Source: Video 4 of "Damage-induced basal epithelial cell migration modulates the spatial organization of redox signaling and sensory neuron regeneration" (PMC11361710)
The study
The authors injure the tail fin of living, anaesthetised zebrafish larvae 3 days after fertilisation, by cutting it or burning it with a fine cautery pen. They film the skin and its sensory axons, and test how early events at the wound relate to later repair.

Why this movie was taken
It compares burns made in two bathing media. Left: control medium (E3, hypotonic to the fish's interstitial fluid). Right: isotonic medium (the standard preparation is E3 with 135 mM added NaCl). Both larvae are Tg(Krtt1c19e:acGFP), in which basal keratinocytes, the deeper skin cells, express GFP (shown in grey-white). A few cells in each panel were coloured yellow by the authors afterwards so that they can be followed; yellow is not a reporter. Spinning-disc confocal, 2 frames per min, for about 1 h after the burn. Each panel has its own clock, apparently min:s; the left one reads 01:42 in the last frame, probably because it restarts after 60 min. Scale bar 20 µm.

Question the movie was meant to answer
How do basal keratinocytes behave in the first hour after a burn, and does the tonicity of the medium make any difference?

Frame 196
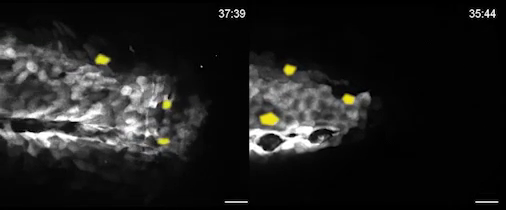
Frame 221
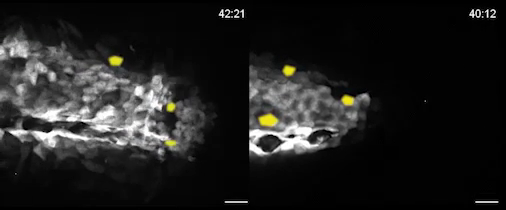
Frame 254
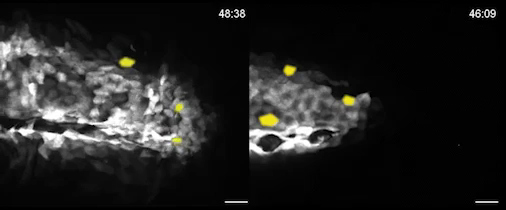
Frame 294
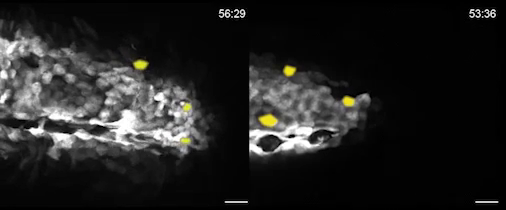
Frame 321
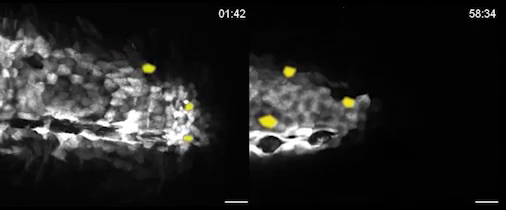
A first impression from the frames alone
A second transverse line appears roughly 10-12 µm proximal to the standing one and parallel to it. Seen: from about frame 284-293 the tissue behind the wound shows two thin, parallel lines across the flow, bounding a strip of dim tissue. Both are still present at frames 302, 311 and 321. The distal one stands where the first line stood from about frame 138. The proximal one is new, lies just below the rear followed cell, and stays nearly put while cells advance. Spacing, read against the scale bar, is about 10-12 µm. My earlier notes treat the line as single. Inference: a second, spaced line would fit a compressed layer that wrinkles progressively away from the wound, for example periderm or basement membrane buckled by the crowding sheet. A single step at a burn edge would not predict it. Alternatives are the two sides of one widening groove, or edges of overlapping cells.

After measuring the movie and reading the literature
Two late lines border one older strip
In one burned fish fin, two lines across the flowing skin are real, but the one nearer the body was already there, on and off, from about 26 minutes after filming began, so they look like the two sides of one dim strip and not like a new wrinkle; what the strip is remains untested.

What is missing comes first. These are flat projections of one burned larva, so whether the lines mark a fold cannot be tested, and no control reaches the same place.

After a burn in hypotonic medium the basal skin sheet streams toward the wound. The first reader saw two thin lines across the flow near the end and read the proximal one as a new wrinkle. The lines are there in unfiltered frames, 13 µm apart in the upper fin over frames 292-322, with drift below 2 px. Tested by the velocity at which each feature is sharpest, the distal line stands still in 10 of 10 window-band tests, the proximal line in 7 of 10, and upstream tissue in 2 of 30.

The proximal line is not new. It appears with the dark strip and the distal line at about frame 135-145, around 26 minutes, and exceeds the strongest upstream feature about twofold in frames 140-184. It is weak and intermittent: at a fixed tilt it stands above upstream texture at 13 of 24 time points in the upper fin and 16 of 24 in the lower, and at 0 of 8 late points in the upper fin, where a different tilt is needed to bring it out. In three of ten tests it moves. No third stationary line persists. Progressive wrinkling is therefore not supported.

The better reading is one strip with two edges (60%). The rival is a single step, such as the burn margin, where cells stack and lend intermittent borders (30%). Early on, 6 of 13 reliably tracked patches crossed both edges; later, 0 of 89 did, many ending at the proximal line or inside the strip. Either cells stall or dip there, or the tracker locks on to the lines. Two patches near the distal line moved with the tissue.

Support from other larvae is thin. Video 1's burned larva has one dark slot that opens later, is wider, and clearly holds position in part of its length only; it is visible in Fig. 3A. The other burned larva with this label, in Fig. 3 supplement 1, shows no paired lines at the stills given. Videos 2 and 3 were not measured.

The source text in the passages read does not mention it. The nearest paper opened is the source itself; limited searches found no report of a standing strip. What remains as new is a measured, two-edged strip in one larva, cause unknown. An x-z reslice of the original stack would decide.

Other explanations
(1) Progressive wrinkling, with a new line added proximally: about 10%. For: two lines at the end. Against: the proximal line exists from about frame 140; no third stationary line (2 of 30 upstream tests near zero velocity, neither persisting).
(2) A step in the substrate or the burn margin, or cells stacking at one fixed line, the proximal line being intermittent cell borders: about 30%. For: proximal intermittency, bright cells piling up, patches ending there. Against: near-zero proximal velocity in 7 of 10 tests. Not excluded.
(3) Overlap of the fin's two epidermal faces in the projection: cannot be excluded, and could produce either pattern.
(4) Edge of the mounting device (zWEDGI) or optics: about 5%. Against: tissue covered the place by about frame 100 without a line; the distal line later changed tilt (0.20-0.23 to about 0.1).
(5) Drift, saturation, repeated frames, filter ringing: about 3%. A debris fleck was still after frame 132, but two other flecks tracked in that call moved with the tissue (one track with a near-zero match score), so flecks are only partial evidence. Clipping 3.3%. Lines are visible unfiltered.

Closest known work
Nearest opened: PMC11361710 (source; passages and figures). Same larva and flow, and Fig. 3A shows a dark slot in another burned larva; left as new are only the measurement and the two-edge reading.
PMC3527495 (opened in passages): after amputation, contraction with an actomyosin cable at the leading edge; that is the edge itself, not a strip behind the front, and not a burn.
PMC7721437 (opened in passages): basal cells migrate and the superficial layer contracts after tail wounds; no standing strip in the passages read.
PMC5790375 (opened in passages): burns remove collagen fibres next to the wound, at 24 h; a possible substrate difference.
PMC6602581 (keyword passages only): uninformative.
PMC11023313 (search opening only): isotonic medium after burns; no furrow in the opening.

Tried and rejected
Narrowed from my first version: 'cells flow through the strip throughout' is withdrawn (6 of 13 early, 0 of 89 later); 'Figs 3A and 5A show it' is reduced to a slot in another larva and a faint distal feature. Video 1 differs from this movie: onset 37-40 min against about 26, edges 15-22 µm apart against 9-13.5. In its four bands the trough stayed at 416-422 (frames 114-162) at y115-125, was about 418-421 at y130-140, and jumped between 411 and 435 in the two bands at y85-110; patches placed at the slot moved 12-16 µm, and upstream tracks had match scores of only 0.27-0.55. Per-frame peak picking was noisy for the proximal line. The ridge and velocity methods recover the obvious distal line in all windows. Gain-boosted early frames show flecks but no line. No formal significance test.

